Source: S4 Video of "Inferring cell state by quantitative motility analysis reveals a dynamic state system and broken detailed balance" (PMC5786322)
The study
The authors wrote software, Heteromotility, that turns tracked cell paths from timelapse images into many motility features (speed, distance, turning, persistence and others). They apply it to mouse embryonic fibroblasts, myoblasts and muscle stem cells, and group cells into motility states by clustering.

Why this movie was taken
It is one of two example timelapses of primary mouse myoblasts (progenitors of skeletal muscle, from adult C57Bl/6 limb muscle, passage 3-4), plated sparsely about 24 h before imaging. Cells were filmed with or without the growth factor FGF2; the caption does not say which applies here. Single panel, DIC, 20X air objective, no fluorescence. The number beside each tracked cell is its assigned motility state (1 or 2); small circles in the matching colour (1 blue, 2 red) mark positions it has visited. Not every cell is tracked. The T label (T15 to T91) appears to be a frame number; the methods give 6.5 min per frame. No scale bar.

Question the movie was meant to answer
How do individual myoblasts move over several hours, and does the movement of cells given different state numbers look different by eye?

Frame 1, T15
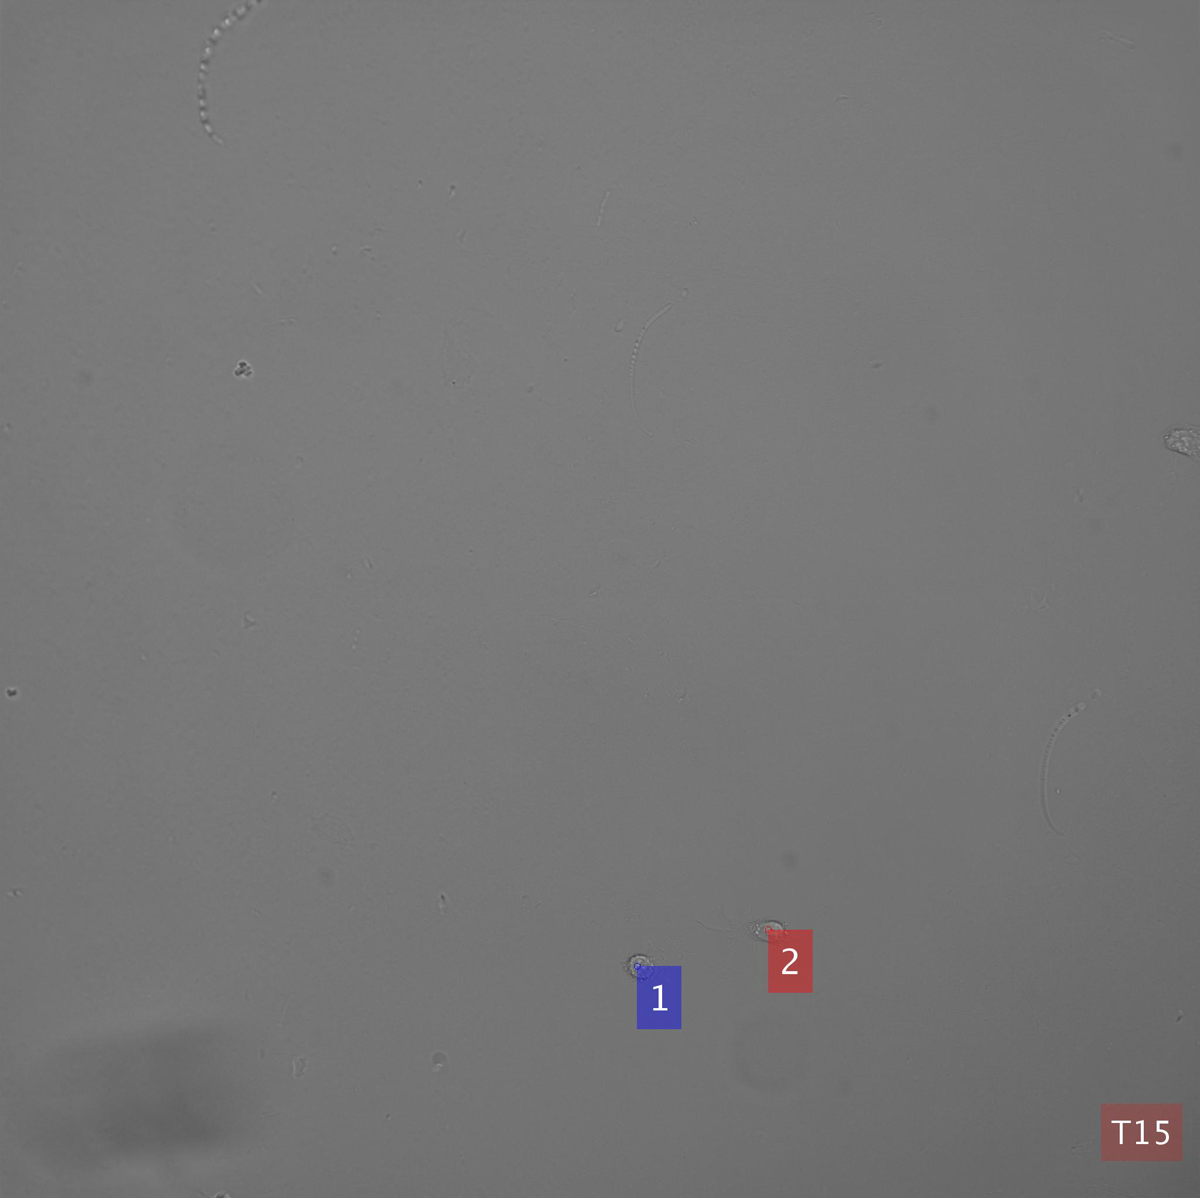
These are primary mouse myoblasts, the proliferating descendants of muscle stem cells, which in injured muscle must crawl to damaged fibres before they fuse. A crawling myoblast generally pushes its front out by actin polymerisation, grips the matrix through integrins, and uses myosin II contraction to pull its rear free. How often it renews that polarity, and how long it keeps it, sets its speed and persistence. FGF2, present or absent here, is a mitogen that helps keep myoblasts undifferentiated and can affect their motility. The experiment asks whether such behaviour falls into distinct states.

Plating is so sparse that the two tracked cells, plus an untracked one at the field's edge, have mostly open substrate around them, so early movement should reflect each cell's own machinery more than crowding. The state 1 cell is compact and round with a slightly ruffled margin and no obvious front, suggesting weak spreading or, possibly, rounding before division. The state 2 cell is oval and polarised, with fine threads extending from the end facing its neighbour. These are probably retraction fibres left by a withdrawing rear, though thin protrusions would look similar. Each cell has only one marked position, so shape hints at polarity, but neither speed nor direction can be judged yet.

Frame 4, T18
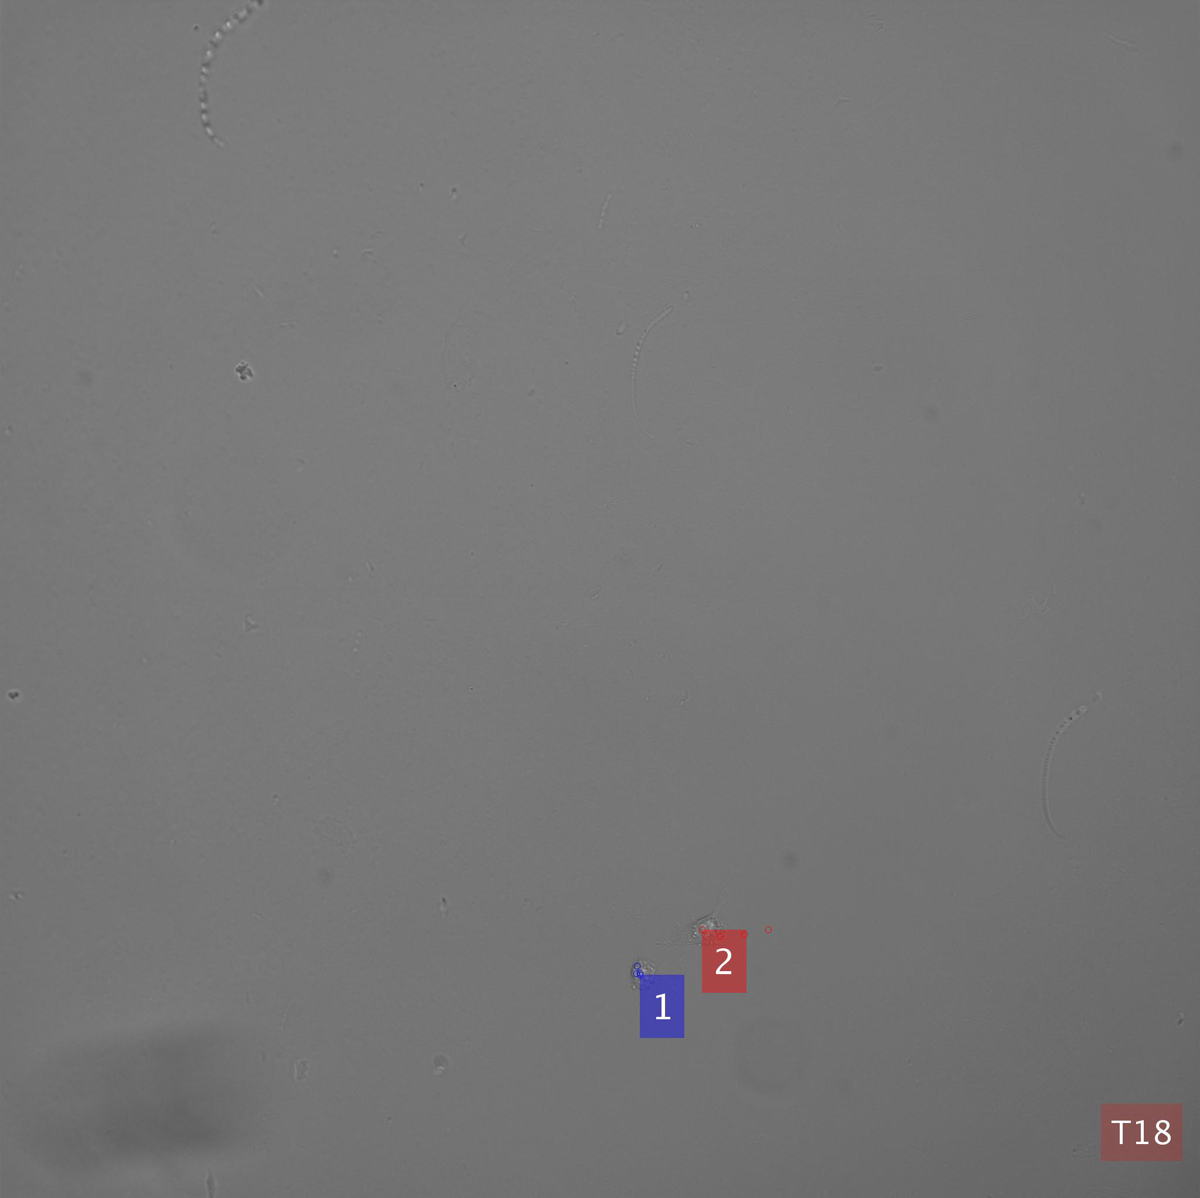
The state 2 myoblast is crawling persistently toward its neighbour, covering about two of its own lengths in roughly 20 minutes. Its marked positions form a nearly straight line, with the last step shorter, so one front has probably dominated, with actin pushing it forward while myosin II draws up the rear. This weakens my earlier reading of its threads as retraction fibres: the cell advanced on the side that bore them, so they were more likely leading protrusions, unless it had just reversed. By T18 its outline is irregular, with fine processes pointing in several directions, so its polarity may be loosening.

The state 1 myoblast barely moves, yet its round margin becomes uneven and knobbly. Its cortex is evidently active, through ruffling or blebbing, without a stable front to turn that activity into travel. This gives no support to division so far. The untracked cell leaves the field, so it is motile too.

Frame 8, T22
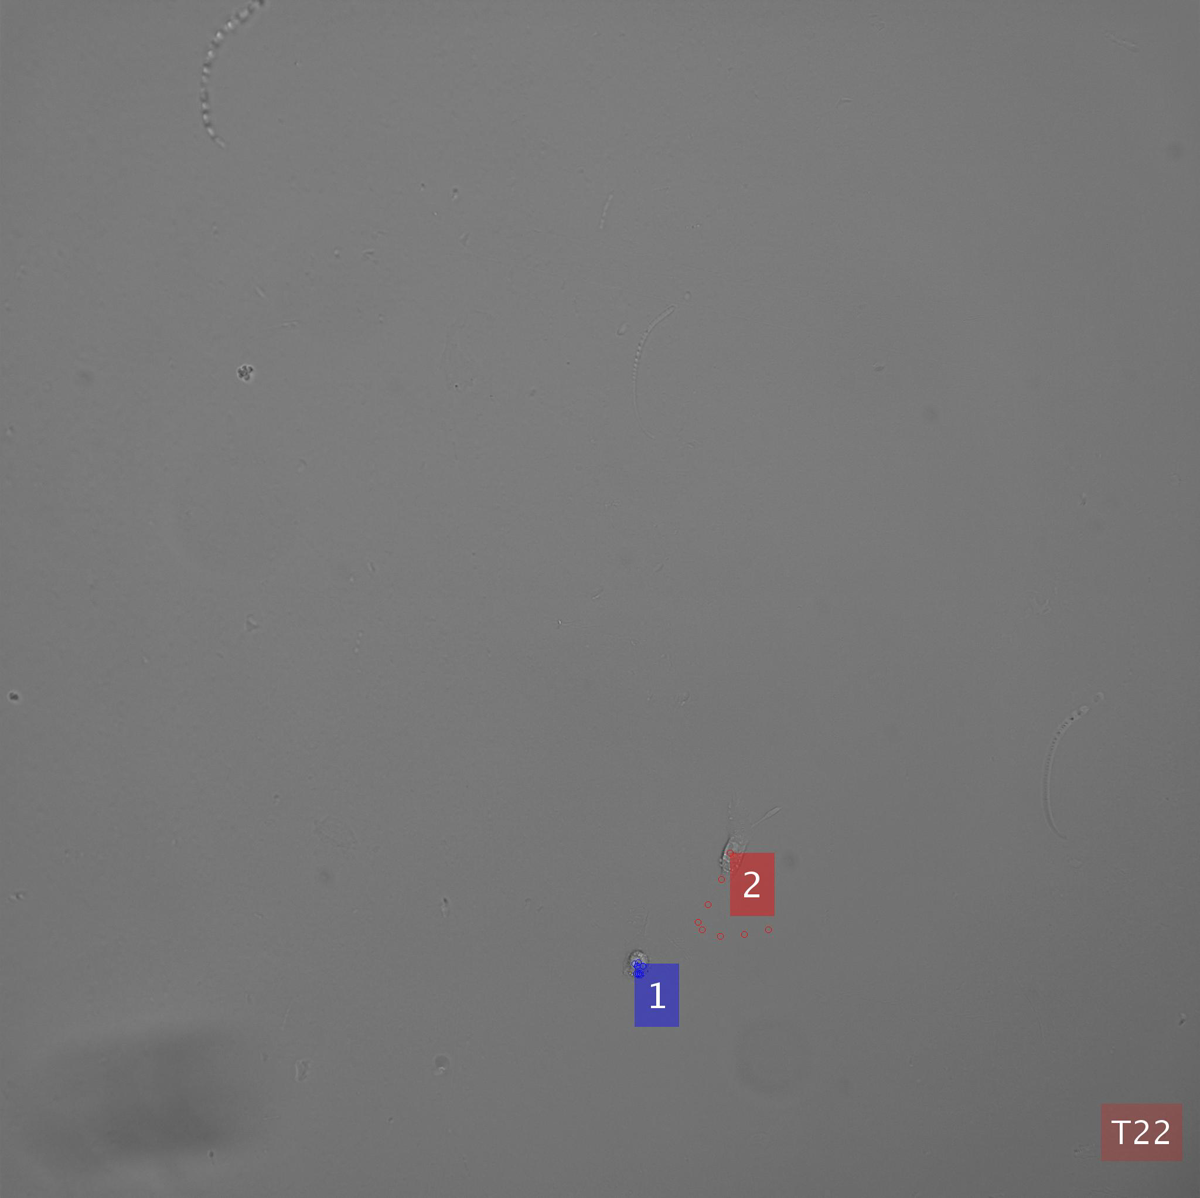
The state 2 myoblast repolarises and turns sharply back, away from its neighbour, which supports the loosening polarity suspected at T18. Its body nearly stalls between T18 and T19 while one of its processes grows into a single protrusion longer than the cell body. The body then narrows behind this new front and follows it, regaining its earlier step size by T22. Protrusion before translocation suggests that actin assembly and new adhesions set the direction, then myosin II pulls the body forward. Fine threads trailing at the rear around T20 are probably retraction fibres.

The bodies never touch, so contact repulsion is not shown, although thin processes may have met; spontaneous front switching would also fit. By T22 the leading process has become two diverging branches, probably competing to set the next heading.

The state 1 myoblast creeps less than its own diameter, its marks still clustered. It remains round and knobbly, with no sustained front and no sign of division.

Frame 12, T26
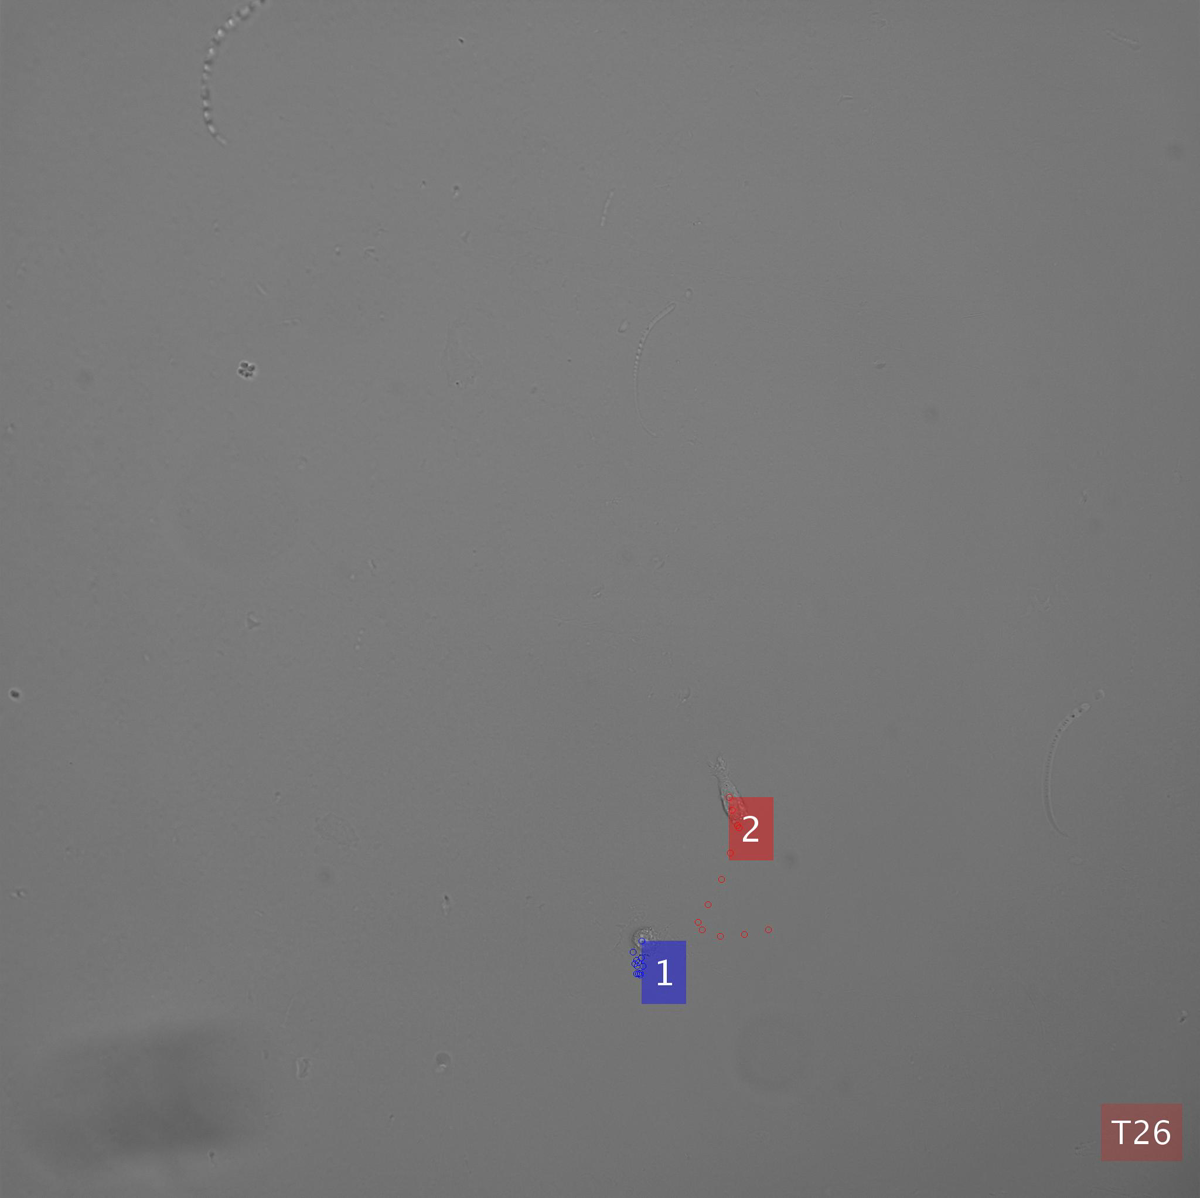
The state 2 myoblast collapses its front and builds a new one, bending its path only moderately. By T23 it has taken one more full step, but both competing branches are gone and the body is rounded with a knobbly margin. Neither branch won, contrary to my guess that they would set the heading. It barely moves through T24, then by T25 sends out one new process, and the body narrows and begins to follow in shorter steps, turned by roughly 40 degrees. This repeats the stall, protrude, translocate sequence seen at the earlier turn. Losing both branches probably reflects weak adhesion and cortical contraction, before actin assembly concentrates at one new site. That the new front forms in the same forward sector suggests some polarity may survive the collapse.

The state 1 myoblast now creeps a little under one cell diameter, mostly after T24, in small zigzag steps. It stays round with a bumpy edge and no long process, so its travel probably relies on short-lived ruffles or blebs. It is slow rather than immobile, and still not dividing.

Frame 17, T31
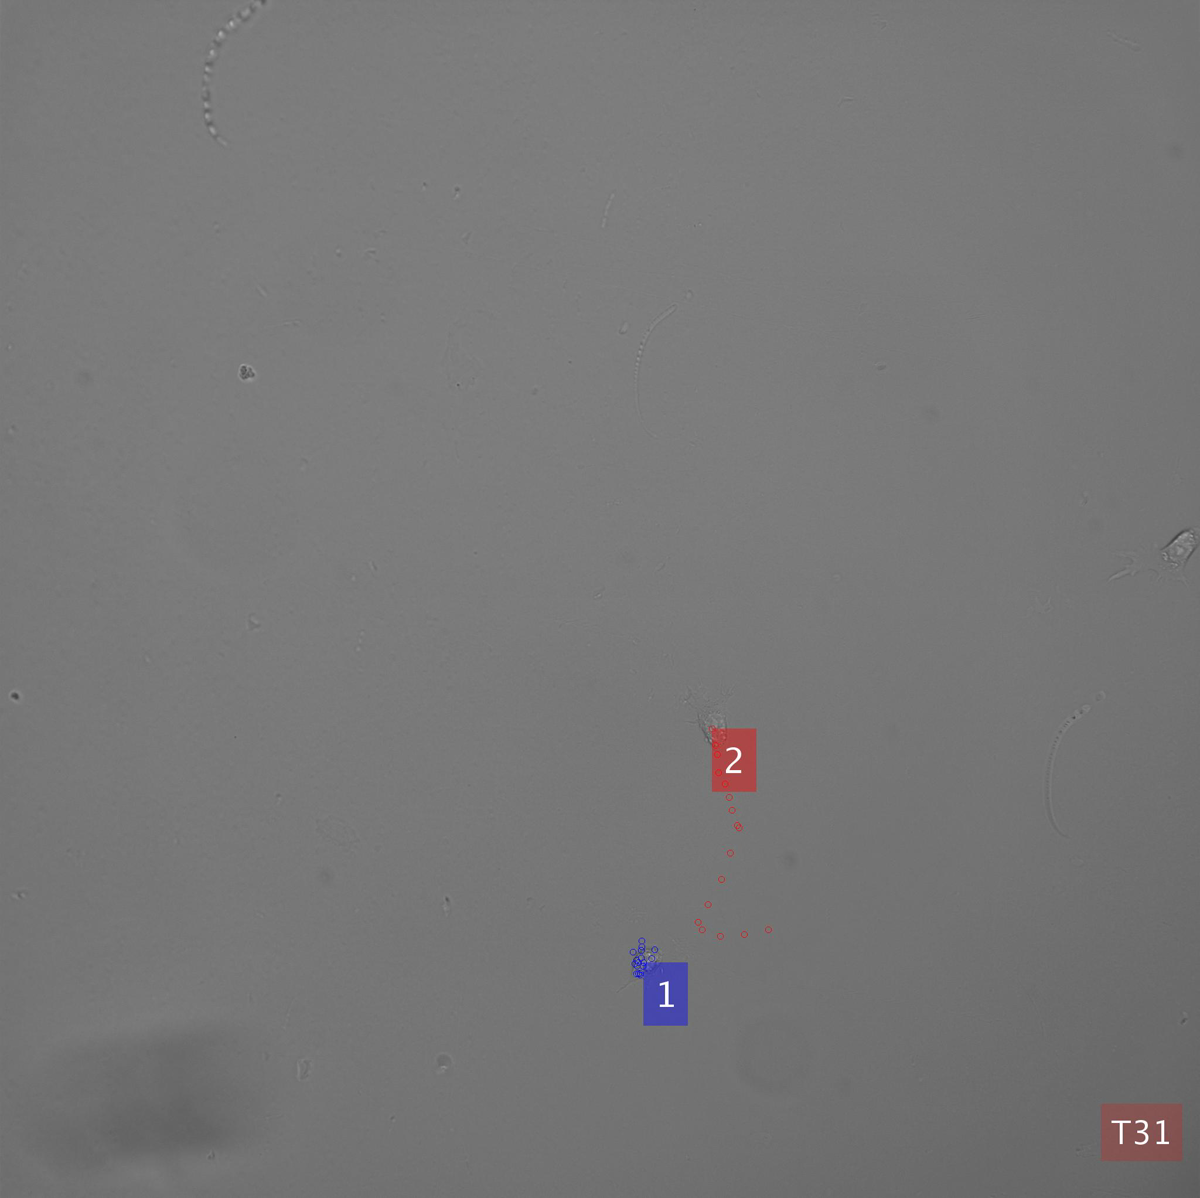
The state 2 myoblast has settled into one sustained run, keeping roughly one heading for about half an hour, with fairly regular steps about two-thirds as long as those of its first run. Its narrow body follows a leading process throughout, so actin-driven extension at the front and myosin-driven retraction of the rear are probably now coupled rather than alternating with stalls. Stronger adhesion or slower rear release could explain the lower speed. By T31 the front has splayed into several fine processes, as it did before earlier resets, though no turn follows yet.

The state 1 myoblast cancels its own progress: it shifts sideways through T29, then returns among its old marks by T31. The creep I noted at T26 was therefore not the start of directed travel; without a lasting front, successive displacements largely undo each other. A fine process does now reach out on the side away from the state 2 cell, faint at T30 and clearer at T31, but the body has not followed it.

An untracked myoblast enters from the field's edge, its branched processes crossing from T28, ahead of the body, which appears by T30.

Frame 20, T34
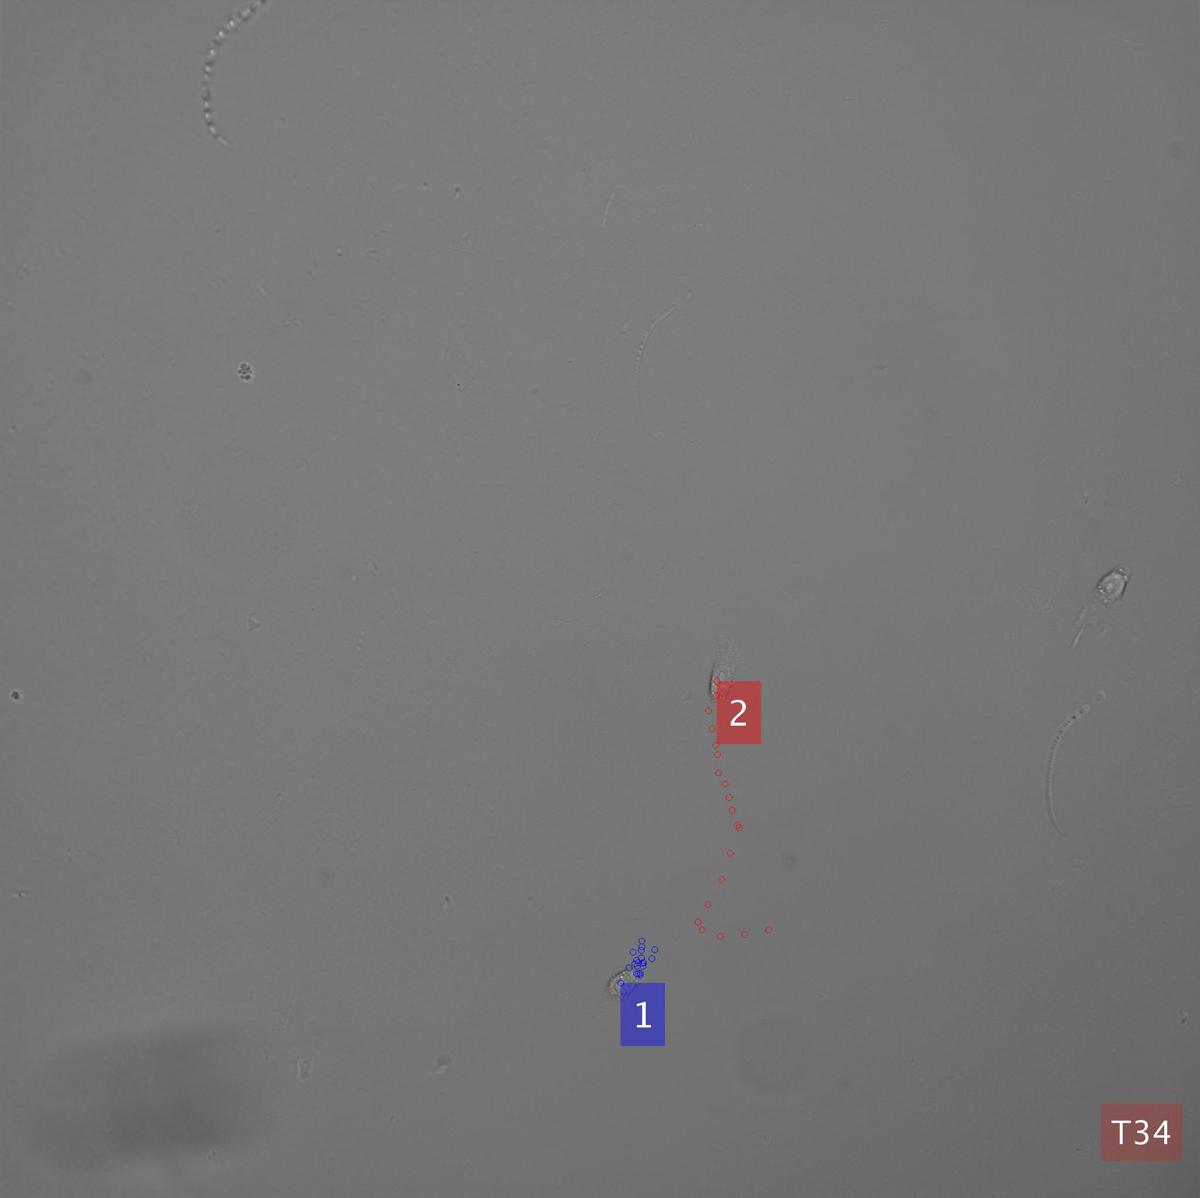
The state 1 myoblast breaks symmetry and starts to travel the way its neighbour does. The fine process that appeared by T31 on the side away from the state 2 cell lengthens by T32 while the body hardly moves. The body then shifts toward it, so by T34 it has left its cluster of marks by about one cell diameter. Probably actin extension and new adhesions laid down a path before myosin II pulled the body along it. Low motility in this cell thus looks like rare polarisation rather than missing machinery, though one excursion may still reverse.

The state 2 myoblast resolves its splayed front without stalling: one tapered process dominates at T33 and its heading bends slightly, with the step size roughly kept, before the front fans out again. Splaying therefore need not precede collapse.

The untracked myoblast outpaces both, covering about two body lengths and veering as its leading processes reorient.

